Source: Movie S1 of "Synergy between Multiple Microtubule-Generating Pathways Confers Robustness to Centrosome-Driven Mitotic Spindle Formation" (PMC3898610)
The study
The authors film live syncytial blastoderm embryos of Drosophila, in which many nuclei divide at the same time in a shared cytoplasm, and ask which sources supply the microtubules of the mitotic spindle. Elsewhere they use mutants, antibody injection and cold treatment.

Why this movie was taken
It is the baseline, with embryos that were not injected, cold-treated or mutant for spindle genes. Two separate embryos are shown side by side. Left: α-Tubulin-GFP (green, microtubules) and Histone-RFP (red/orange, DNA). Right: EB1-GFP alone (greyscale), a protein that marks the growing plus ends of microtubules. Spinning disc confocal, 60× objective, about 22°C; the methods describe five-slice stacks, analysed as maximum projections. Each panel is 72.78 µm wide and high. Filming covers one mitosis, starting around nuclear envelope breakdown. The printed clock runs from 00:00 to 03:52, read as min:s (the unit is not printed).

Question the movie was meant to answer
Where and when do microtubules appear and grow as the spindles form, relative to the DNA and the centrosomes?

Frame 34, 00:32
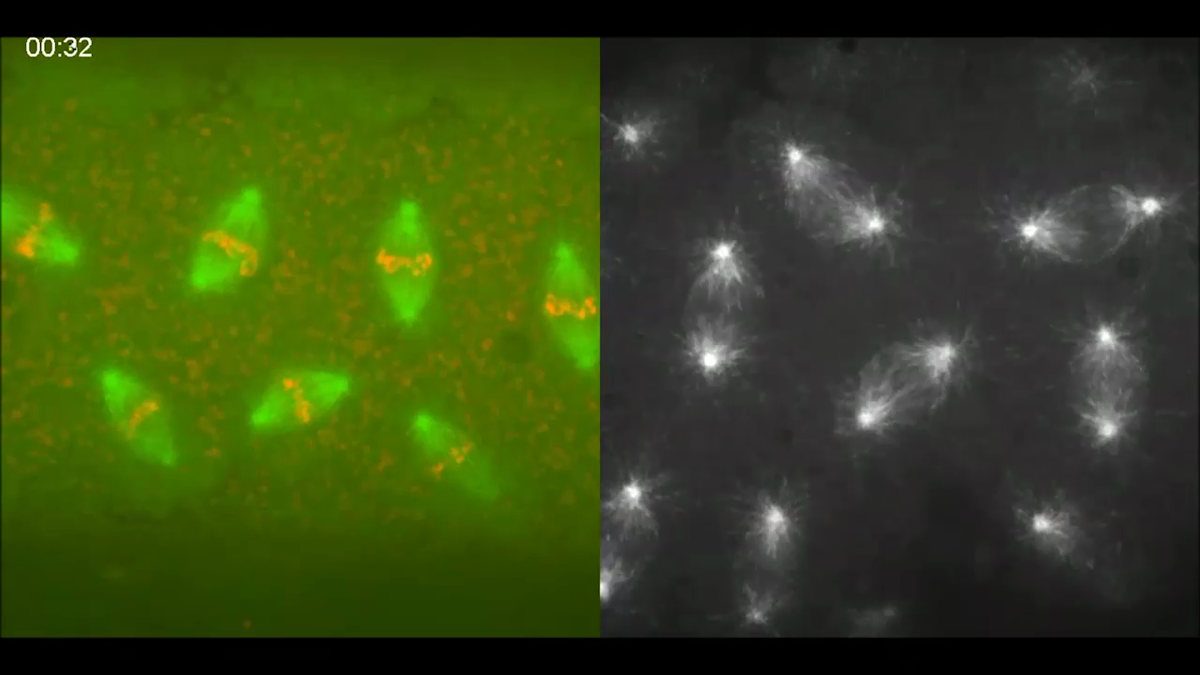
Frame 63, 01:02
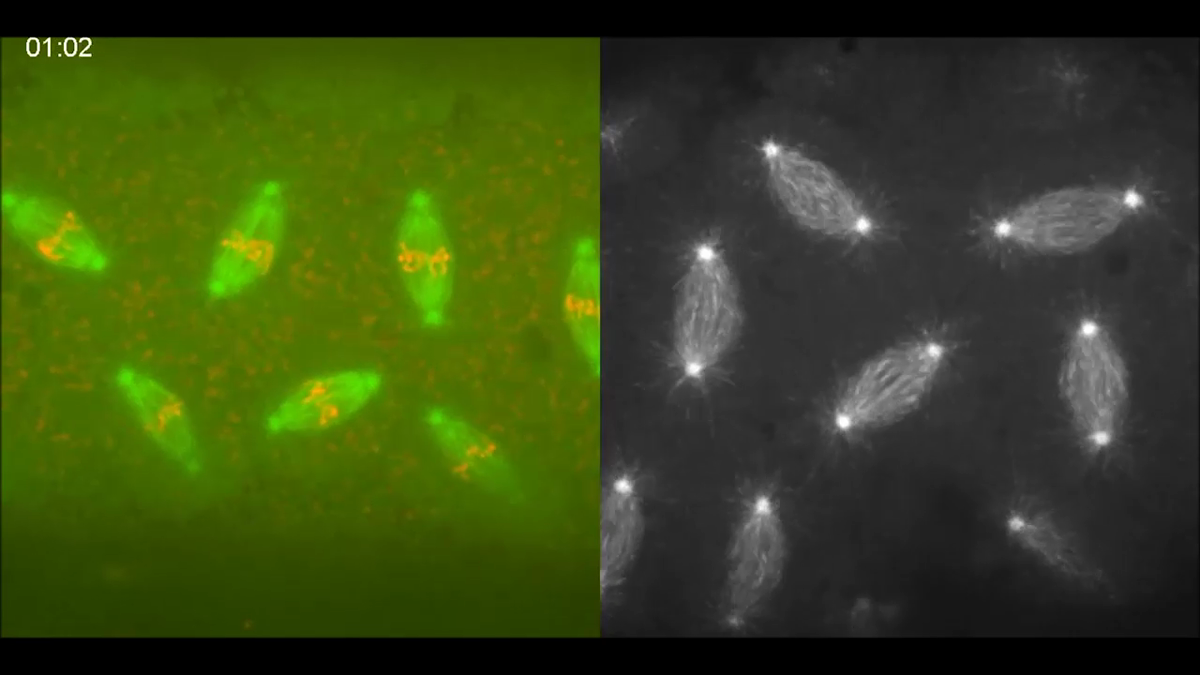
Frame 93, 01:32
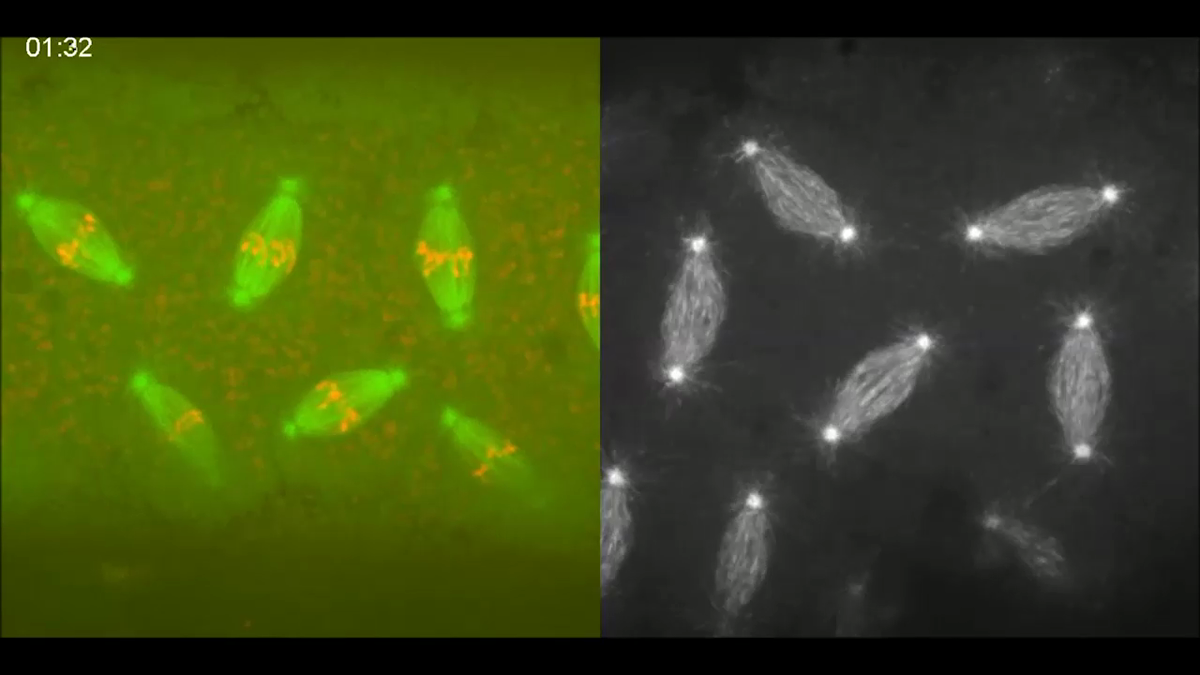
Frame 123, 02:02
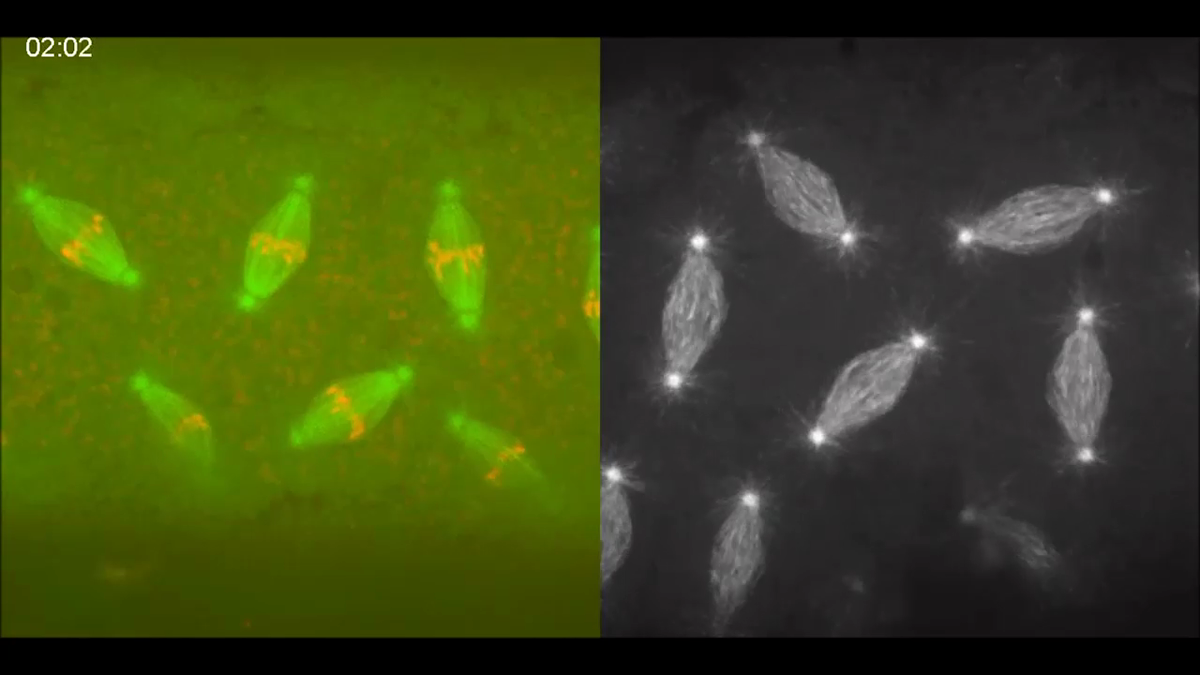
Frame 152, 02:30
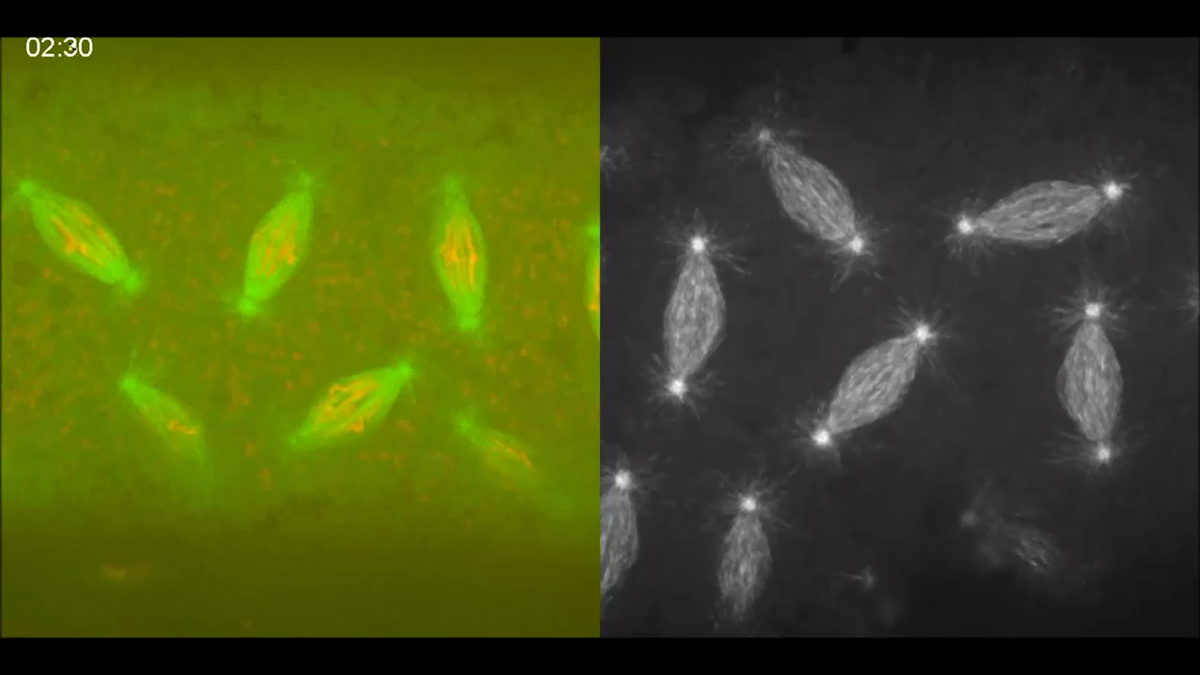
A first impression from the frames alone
The last nucleus to be invaded by plus ends is among the first to clear them from its poles, so entry and exit order differ between neighbours. Seen: at 00:26-00:32 the upper-right nucleus is still partly empty of EB1 while the central nucleus already has plus ends crossing it. At 03:18-03:24 the same upper-right spindle, with the upper-left one, already has pole-side gaps and a short midzone, while the central, left and lower spindles are still filled much closer to their poles. If mitotic exit simply followed entry as a wave with a fixed delay, the order should be kept. Inference: assembly-to-exit time is shorter in the late starter, either because a shared exit signal arrives from another direction or because envelope opening to microtubules is decoupled from the cell-cycle clock. The notes record both the lag and the early midzone but do not connect them.

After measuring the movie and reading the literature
Late-filling nucleus loses its polar microtubules early
In one fly embryo, the nucleus that growing microtubules fill last (1 of 5 measured) is among the first three to lose them near its poles, but its filling starts on time and its lateness can be accounted for by a longer distance and one slow side.

Not testable here: the order of envelope breakdown, depth or tilt, envelope integrity, and repetition in a second wild-type EB1 embryo. Everything below rests on one nucleus of five in one embryo, with a mutant embryo as a weak comparison.

When a fly embryo's nuclei enter mitosis, microtubules grow in from two poles and meet in the middle; at exit, plus ends leave the pole regions and concentrate at the midzone. The first reader saw that the upper-right (UR) nucleus fills last yet clears early, and inferred that entry and exit follow different clocks or directions.

The description holds. Equatorial EB1 reached half its plateau at 29 (R), 31 (UL), 33 (C), 34 (L) and 39 s (UR); UR was last in 45 of 45 settings. Pole-side EB1 halved at 193-194 s in UR, R and UL and at 197-198 s in C and L. UR is in the first group, not clearly first, and the gap is two or three new images.

The inference is not supported. All five nuclei contain soluble EB1 above the cytoplasmic level from frame 1, flat until about frame 19, so breakdown as the paper defines it is past. Measured against each nucleus's own plateau, both UR poles reach 3.5-4 µm on time. UR's left pole stays in the neighbours' range throughout; only its right pole is late from 5 µm, beside a visible rim. UR's poles are also farthest apart; the other four nuclei extrapolate to 37.2 s against 36.6 s observed, but that is four points (r 0.77). The other four nuclei keep nearly the same order at both ends, so no second wave direction is needed. Spindle elongation ranks UR third or fourth of five in 20 of 20 fits.

Results against my reading: UR is 5 s late at 5 µm with a fixed threshold; a shared image jump at frame 22 may make starts look more alike; and in d-tpx2 the starts are spread, with one nucleus late at matched distance, so the account does not generalise. Tilt remains open.

In d-tpx2, fill order did not predict clearing order in seven nuclei, but the movie stops early.

In the parts read, the paper pools spindles; Fig. S1 shows variable filling without exit, and Fig. S2 pools centrosomes. PMC3813724 reports identical patterns for metaphase and anaphase onset, which fits a shared clock with local scatter in filling. Whether late filling can leave exit undelayed stays open.

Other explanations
1. Shared exit signal from another direction (reader's inference). For: clearing falls roughly along a lower-left to upper-right gradient (residuals 1.7 s or less, 5 points, 3 parameters). Against: without UR, entry has the same gradient direction (0.152, -0.149 versus 0.122, -0.115 s/µm; 4 points, 3 parameters); UR's elongation is not early. About 7%.
2. Envelope opening decoupled from the clock, or locally blocked at UR's right pole. For: about 8 s stall beside a visible rim and late arrival from 5 µm. Against: both UR poles advance on time to 4 µm; no envelope marker; centrosome distance, tilt or fewer microtubules could do the same. About 13% as main cause; may contribute.
3. Tilt or depth. UR is near the field edge with unequal poles; UL's upper pole dims. Projections cannot exclude this, and pole distance itself is a projected length. About 15-20% as a substantial contributor.
4. Compression or repeated frames: duplicated pairs and the frame-22 jump affect all nuclei alike and cannot create the rank difference, though they blur the onset times. Under 3%.

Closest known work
PMC3813724 (passages opened) is the nearest: in syncytial Drosophila embryos the onsets of metaphase and anaphase show identical wavefront patterns. Same: compares an early and a late mitotic marker across space in this system. Differs: histone shape averaged in slices, not EB1 filling of single nuclei; it finds order kept. Left as new: only that one nucleus's EB1 fill rank can differ from its clearing rank, n=1 of 5.
PMC6706241 (abstract only): Cdk1 inactivation in anaphase and an Aurora B 'ruler' in Drosophila and human cells; about exit, not filling.
PMC3080273 (abstract only): anaphase B in the embryo starts by a cell-cycle switch with plus-end reorganisation, background for the pole-side gap.
Deneke 2016 and Vergassola 2018 (Cdk1 waves) were seen only as references in PMC6027435: leads, not tests.

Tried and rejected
Tubulin-embryo tracking failed as the embryo drifted (pole distances froze or shrank); its exit order was not used. Histone stills were looked at but not scored. d-tpx2 spindles e (edge) and i (wrong track) dropped. Rim-to-rim width unreliable for UL (3.8 µm); pole-pole distance used instead. C's elongation onset unstable (175-190 s). The idea that a common start plus travel distance explains filling in general was rejected by d-tpx2, where starts are spread. d-hurp not analysed.

